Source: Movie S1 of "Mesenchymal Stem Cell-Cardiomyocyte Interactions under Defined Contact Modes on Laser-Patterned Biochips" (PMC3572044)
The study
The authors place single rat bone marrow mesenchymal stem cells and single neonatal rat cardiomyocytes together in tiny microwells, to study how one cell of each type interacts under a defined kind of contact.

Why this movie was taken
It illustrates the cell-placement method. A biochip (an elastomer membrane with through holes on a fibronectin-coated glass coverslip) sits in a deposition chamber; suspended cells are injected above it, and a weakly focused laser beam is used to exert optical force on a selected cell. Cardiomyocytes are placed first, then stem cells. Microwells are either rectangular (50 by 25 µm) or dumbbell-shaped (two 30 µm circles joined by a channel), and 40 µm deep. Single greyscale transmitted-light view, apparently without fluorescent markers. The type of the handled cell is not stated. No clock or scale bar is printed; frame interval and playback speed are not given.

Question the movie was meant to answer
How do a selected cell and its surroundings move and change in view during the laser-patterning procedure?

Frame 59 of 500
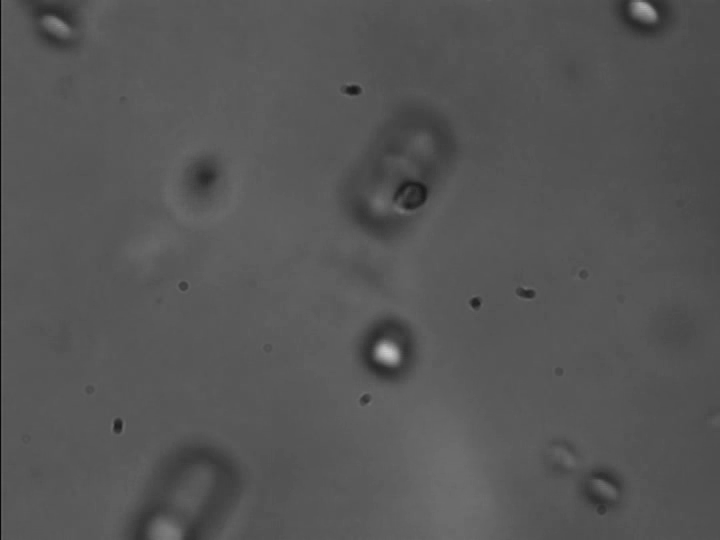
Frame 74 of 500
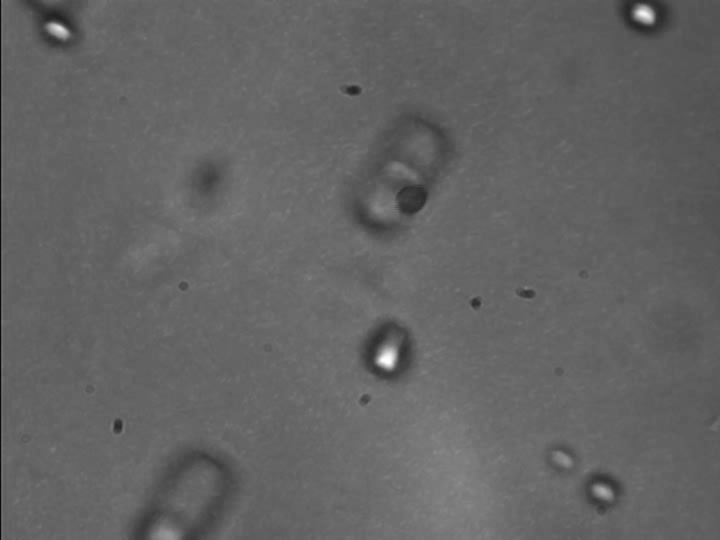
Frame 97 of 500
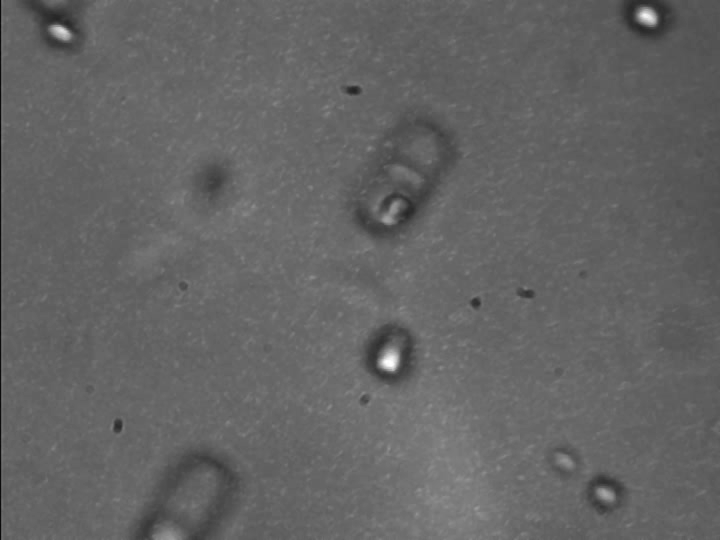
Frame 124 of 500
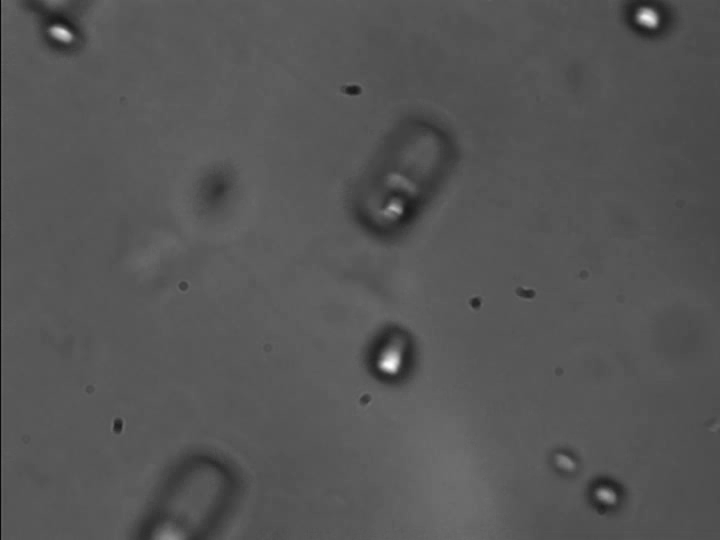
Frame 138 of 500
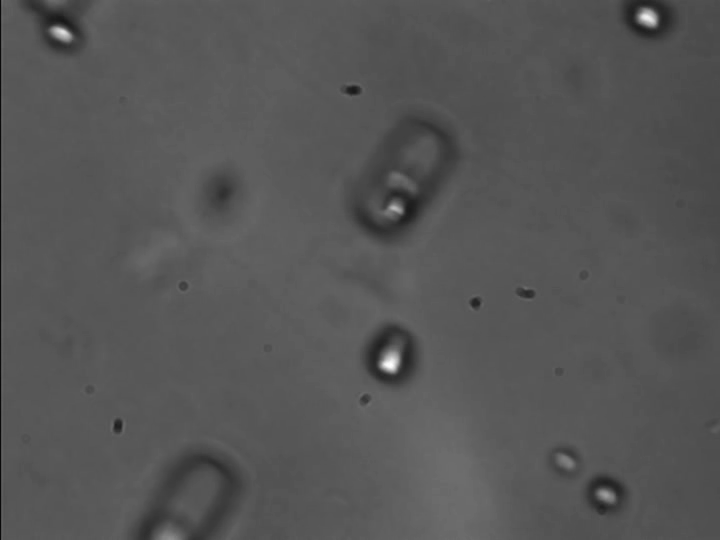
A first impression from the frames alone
Both handled cells seem to go deeper only after the laser veil returns, not while left to gravity. While the veil is absent, the first cell (about frames 72-74) and the second (409-427) stay dark discs in their wells. Soon after it returns (frames 86-97 and 442-470) each gains a bright core, while the well walls and stranded cells keep nearly the same focus. On the reading that this change means the cell has dropped below the focal plane, the same sequence occurs twice. A rounded cell denser than medium should sink by itself at roughly micrometres per second (rough Stokes estimate). So the veil-free pauses were very short, or the cell was supported by a wall, weak adhesion or near-neutral density, and the beam's push did most of the lowering. Each cell also moved sideways when the veil returned, so rotation or altered lensing by the walls could mimic descent.

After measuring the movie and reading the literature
Laser, not settling, probably lowers cells into wells
At the two moments tested, a cell being placed in a tiny well looked unchanged while the laser haze was absent for what was probably under a second, then seemed to sink steadily when the haze came back, much as the authors say their laser method works.

No laser log, z-calibration or clock exists for this movie, so cause and speed are inferred. What can be tested is whether two handled cells changed height only with the laser haze.

At the two transitions named by the first reader, the pattern is real in 2 of 2 cells. With the haze absent, core brightness barely moved: 0.11 grey per frame for cell 1 (frames 62-73) and 0.09 for cell 2 (411-432). After it returned, the cores brightened at 1.96 and 1.14 per frame. Stranded and resident cells did not brighten comparably. Both cells also jumped to nearly the same camera position, which fits a fixed beam axis.

Is brightening descent? I matched each ramp to the same cell's images taken while the operator changed focus. For cell 2 the best match walks through that series in order, with correlations of 0.96-0.98. For cell 1 the order is the same but the correlation is only 0.73-0.82. So descent is well supported for one cell and moderately for the other.

The wider claim fails. Of five off-to-on transitions with the handled cell in view, brightening clearly begins at two; one is ambiguous, one dims and one shows no clear change. Cell 1 brightened slowly with the haze absent at 125-138, no slower than just before. With the haze present it dimmed at 140-150. Brightness may peak and fade with depth, so these windows are hard to read, but they speak against "only". Cell 2's dark disc at 409 came from a refocus, and that cell already had a bright core under the haze during guidance.

The claim about gravity is weak. Stage travel, the paper's 150 µm/s and the 50 µm well suggest about 27-31 ms per frame, or 40 ms at an assumed 25 frames per second. The pauses then last roughly 0.3-0.9 s, in which a cell settling at an estimated 4 µm/s would move only 1-4 µm. Cell 1 also overlapped a wall and may have been supported. Nothing unusual about cell density is required.

The best reading, about 75% likely for these two events, is a beam that centres the cell and pushes it down. The paper states this: guidance at 50 µm/s vertically by optical force, citing this movie, with the beam drawn in Figure 1. Figures 2, S1 and S2 add no descent data. Optical pushing into recesses and along weak beams is known elsewhere. Movie S2 cannot test it. What remains unreported is only the contrast with the pauses, and it is not surprising.

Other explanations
1. Rotation or wall lensing, about 12%. Against: fixed lateral position in both ramps and cell 2's near-exact retrace of refocus images. For: cell 1's retrace is only moderate, and cores are irregular.
2. Focus drift, about 3%. Against: residents and stranded cells do not brighten with the handled cell.
3. Veil light added to the core, under 2%: gives a step, not a ramp.
4. Wall or rim support during the pause: about 50% as a contributor for cell 1, which overlapped the right wall; low for cell 2.
5. Near-neutral density or adhesion, about 15% as an extra cause. An untrapped cell kept similar blur (half-width 11-14 px) over frames 62-210, a coarse test on 1 cell.
6. Heating or convection from the beam, about 5%; untested.
7. Descent unrelated to the beam, coincident twice, about 5%: favoured by cell 1's brightening with the veil absent at 125-138.

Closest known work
PMC3572044 (opened) is nearest: vertical lowering by optical force in this movie. Left as new: only the contrast with veil-free pauses, in 2 events.
PMC9496393 (opened): radiation pressure pushes particles into protrusion cavities. Same: optical push into a recess. Differs: on-chip waveguides, 1 µm beads, flow.
PMC12007102 (opened): simulated weakly focused beam traps transversely and pushes along its axis. Same force pattern. Differs: nanoparticles, no wells.
The group's method papers (refs 19, 20) were not found in my searches and were not read.

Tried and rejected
A rule that every veil-on window brightens and every veil-off window is flat: rejected, since several windows contradict it. The ring tracker lost cell 1 after frame 95 and cell 2 in about 370-407 and 467-481; fixed positions were used instead. First stage-shift script failed, rewritten. Frames after about 476 excluded for refocus. Free-cell tracking jumped to a fixed speck after frame 238. Brightness was not converted to micrometres because no z-step is known.

